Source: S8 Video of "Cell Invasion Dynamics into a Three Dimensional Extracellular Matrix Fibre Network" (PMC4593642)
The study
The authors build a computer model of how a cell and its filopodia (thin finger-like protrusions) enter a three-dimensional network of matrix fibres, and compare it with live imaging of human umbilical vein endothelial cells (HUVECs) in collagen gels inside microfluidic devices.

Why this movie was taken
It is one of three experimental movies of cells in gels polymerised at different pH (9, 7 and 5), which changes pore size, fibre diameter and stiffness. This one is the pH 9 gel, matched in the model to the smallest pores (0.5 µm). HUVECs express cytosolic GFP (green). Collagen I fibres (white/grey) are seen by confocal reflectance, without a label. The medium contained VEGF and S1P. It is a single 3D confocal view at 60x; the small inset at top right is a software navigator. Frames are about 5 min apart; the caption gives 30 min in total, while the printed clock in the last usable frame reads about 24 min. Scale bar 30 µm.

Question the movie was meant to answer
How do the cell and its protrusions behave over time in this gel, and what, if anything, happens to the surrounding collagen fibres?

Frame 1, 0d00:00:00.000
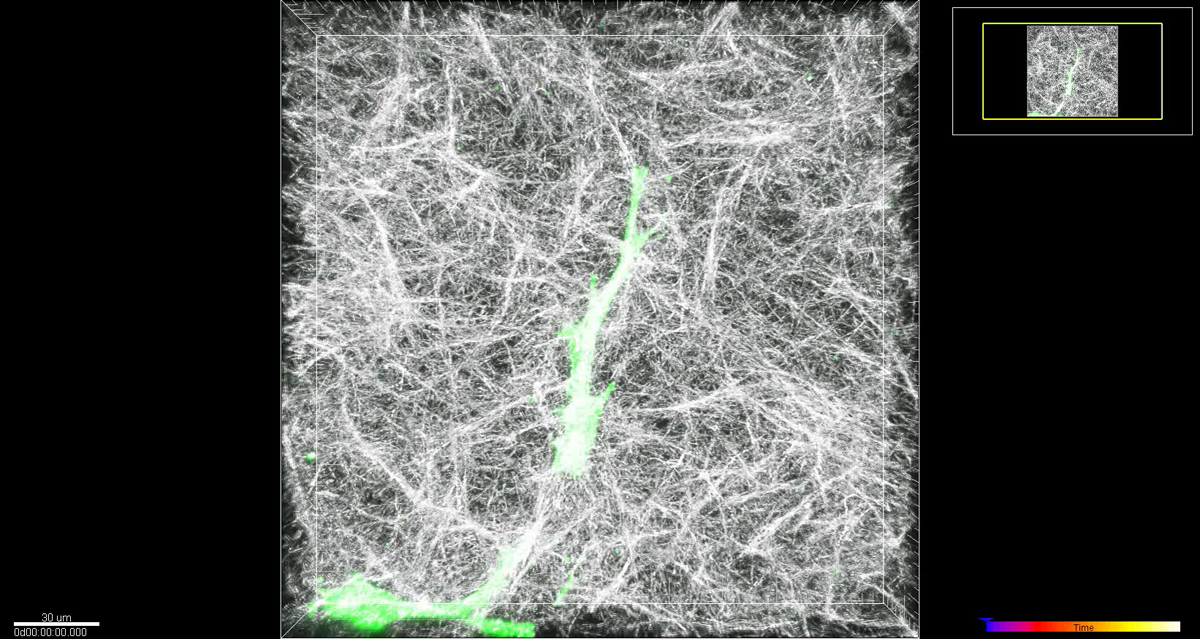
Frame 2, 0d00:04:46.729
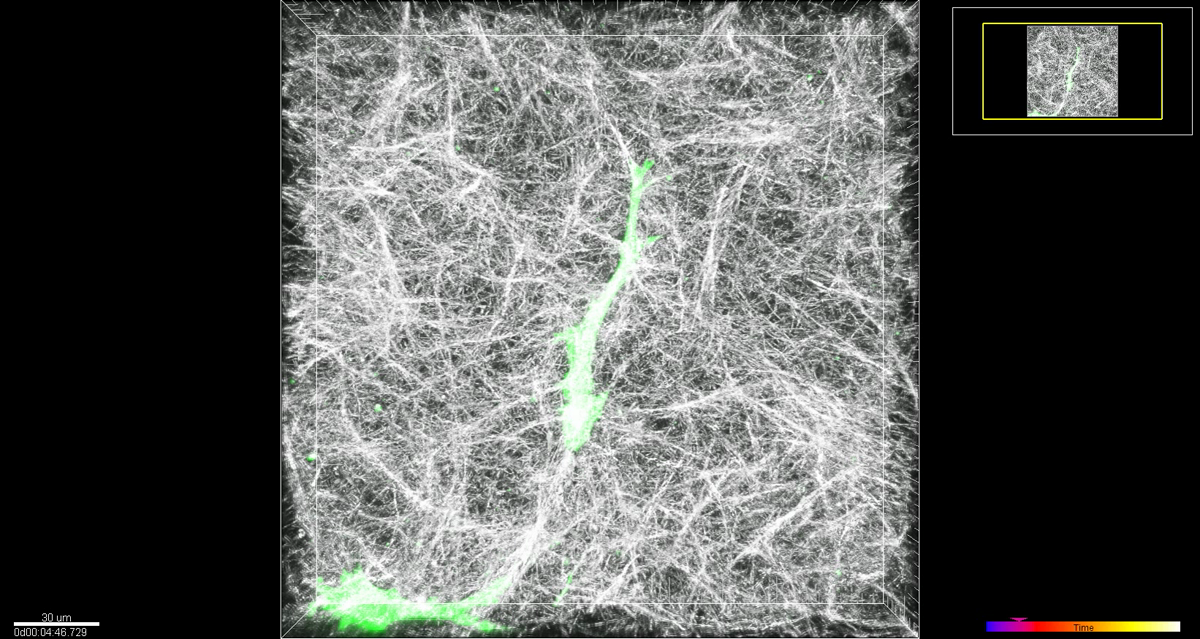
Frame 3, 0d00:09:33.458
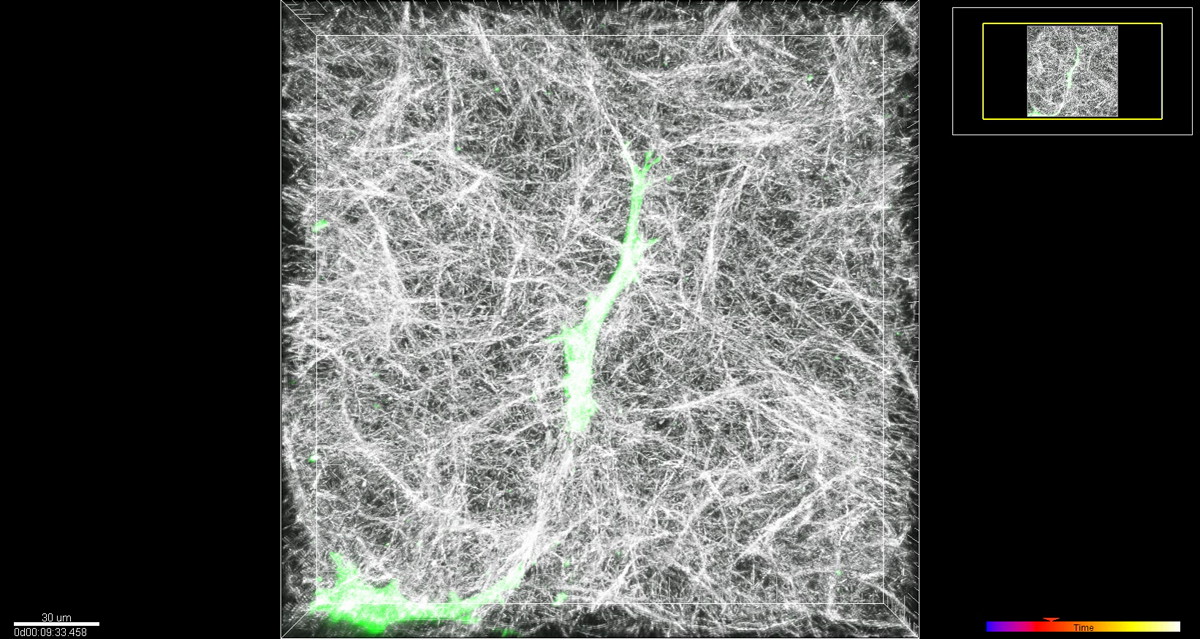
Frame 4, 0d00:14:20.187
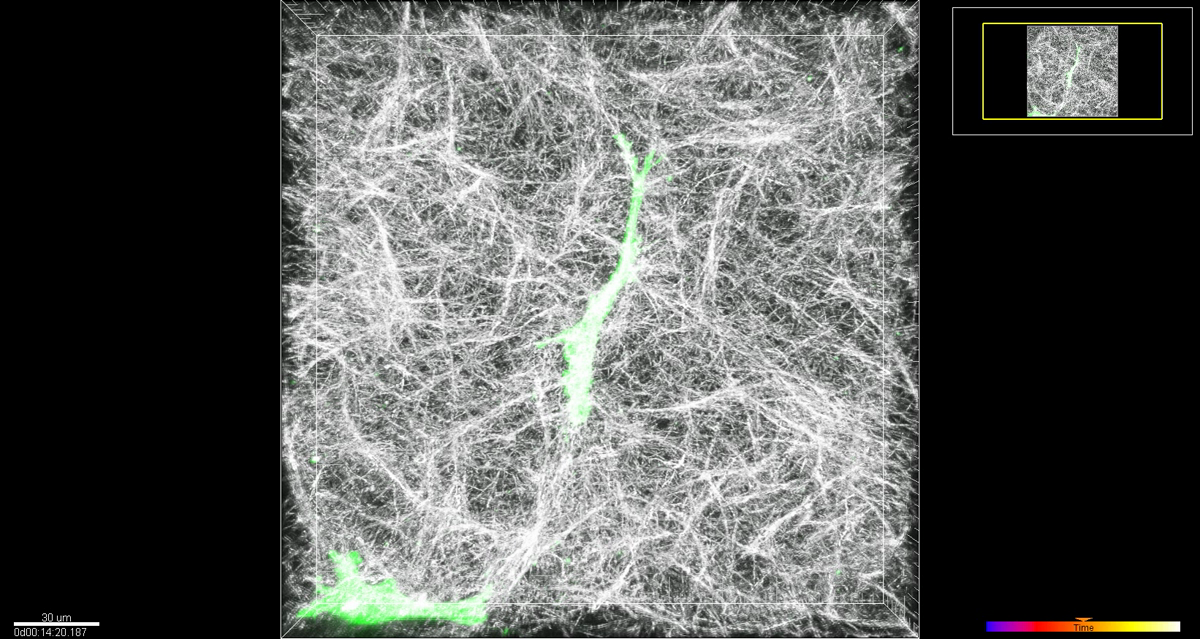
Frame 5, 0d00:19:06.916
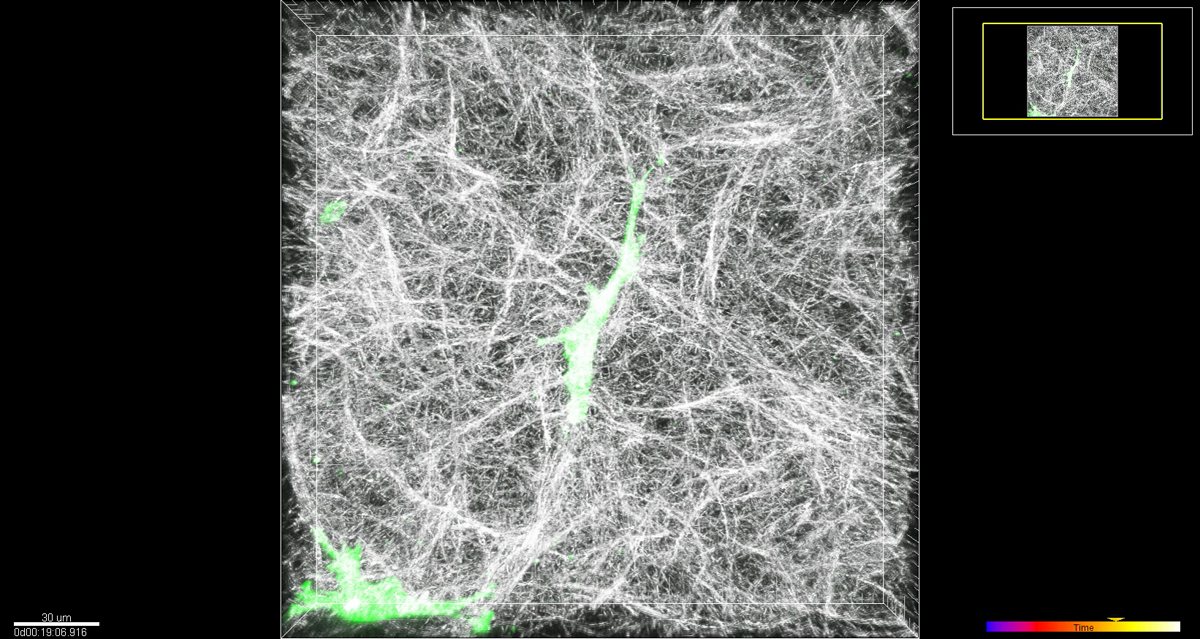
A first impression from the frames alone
Rear retraction is confined to the segment behind a persistent shoulder protrusion; shoulder and shaft node stay nearly fixed. Seen: the broad end withdraws about 18 µm by frame 4. The shoulder protrusion and the kinked, side-branched node on the shaft stay almost in place relative to the gel in all six frames, and the shoulder protrusion lengthens while tip branches come and go. Almost all the shortening is therefore behind the shoulder. Inference: these side protrusions may be long-lived anchors that pin the cell and set where the rear stops, so a lateral protrusion would act as a brake or holdfast rather than a failed front. The notes mention the shoulder only in passing and do not explain why it outlasts the tip branches.

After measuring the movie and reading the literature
Cell's rear shortens while its middle stays put
In one blood-vessel cell in a collagen gel, the broad rear pulled in by roughly 20 µm over about 24 minutes while the middle and kinked shaft stayed nearly in place, but the withdrawn zone begins well behind the side protrusion said to be the anchor, and whether that protrusion holds anything was not tested.

The holdfast idea needs adhesion labelling, 3D tracking or ablation. None can be done with this file, so cause is untested. What follows concerns one cell in six projected frames.

Seen: the broad lower end withdraws about 18-22 µm by frame 4 and then nearly stops, while the shoulder and the kinked shaft shift by no more than about 2 µm. About 96% of the net loss of projected area is behind row 390 (496 to 109 µm²), and the two middle segments do not shrink. The front is not perfectly still: shaft area also drops at frame 5 and the tip moves back and forth. Drift is under a third of a pixel per step to frame 4, and a 0.6% field-wide shrink afterwards is too small to matter.

Three details need correcting. The boundary is not at the shoulder: cell edges hold for a further 16-21 µm behind it, and the rear rests 26-29 µm behind it. The node stays, but its green side branch shortens by about 6-8 µm. The shoulder spike grows along a fibre already touching the shoulder in frame 1; its row shifts and a second projection appears, so one persistent protrusion is not established.

These points count against the shoulder or node setting where the rear stops. Other movies do not settle it. In S11, filopodium A retracts without an early shift of the nearby shaft, but the tip and upper shaft edge move later and the rear is not in view. In S9, side branches disappear and the bulky end then withdraws about 5 µm, mildly for a brake. Each is one cell. None of three other movies clearly repeats the pattern.

The best reading is plain trailing-end detachment. Fibres below the rear move away from it by about 0.6 µm during the retreat, as released tension would give; but only the first step stands out from neighbouring regions, and the same fibres move again after the rear has nearly stopped. This support is weak. What holds the middle cannot be told from cytosolic GFP.

The paper shows this cell as a still in Fig 4D and plots average filopodium speeds; Fig 5 treats another cell. I found no rear retraction or anchoring of this cell in what I read. Rear-confined retraction in 3D matrix, adhesion stability deciding hold or retraction and force-bearing lateral protrusions are published. Little is left as new, and I score it low.

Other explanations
1) Shoulder or node protrusion is the brake (first reader), about 8%. For: the spike grows and stays while the site moves <=2 µm; in S9 (1 cell) the left branch is lost (x 569 -> 607, f1-7) and the bulky end then retreats from row 225-226 to 239 by f10-11, ~4.7 µm. Against: the rear stops ~26-29 µm behind the shoulder; the node stays while its green branch shortens; the spike is short when the rear starts to move (f1-2). S11 (1 cell) leans against: filopodium A is lost (x 398 -> ~530, f9-15) with shaft edges at y=400 unchanged to f15-17 (582-629 -> 583-632). But S11 is not clean: the tip row falls 612 -> 595 -> 577 (f9, 17, 29), it was already unsteady before (636 -> 615, f1-3), and the left shaft edge moves 583 -> 597 by f25-29; its rear is not shown.
2) Nucleus or bulk sets where the rear stops; a variant of the best explanation, not separable. For: a wide body remains behind the shoulder; nucleus suggested as a partition in PMC6863396. Against: no nuclear label.
3) Display or depth artefact, about 7%. For: projection; brightness falls in f5-6. Against: most retreat is in f1-4, before that change.
4) Whole-cell shortening with its neutral point near the shoulder, about 5%. For: the front area also falls at f5. Against: the middle does not shrink.
Undetermined: about 10%.

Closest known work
Nearest: PMC6863396 (opened in passages), rear retraction in 3D matrix by caveolae/RhoA, effects confined to a large region at the back. Same: rear-confined retraction. Differs: fast tumour cells, mechanism shown. Left as new: only one endothelial example with a side-branched middle, without mechanism.
PMC4643399 (opened in passages): 3D collagen; stable versus retracting adhesions by local fibre stiffness; protrusions follow fibres. Differs: fibroblasts, labelled adhesions, mostly the leading edge.
PMC7374753 (opened in passages): lateral protrusions that attach to neighbouring fibres and exert force. Differs: suspended nanofibres, no test of rear stopping.
PMC2764386 (opened in passages): protrusion and retraction of fibroblasts in collagen.
PMC6946139 (opened in passages): endothelial sprouts, protrusion retraction linked with matrix displacement.
PMC2777763: tried, not in the open collection. PMC7984637: seen only as a search result.

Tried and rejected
Drift or zoom as the cause: <=0.3 px drift in f1-4 and a 0.6% scale change at 4->5. The large inward fibre movement at 4->5 was that scale change. Mask-template tracking of the uniform shaft was discarded (slid 14 px at f6); rear-lobe mask templates hit the search limit. The f2 rear row was discarded (fibre segmented as cell). S9 f5 duplicates f4 and f12 returns to the start, S11 f30 likewise; excluded. Tests not possible here: adhesion label, nuclear position, 3D tracking, ablation.

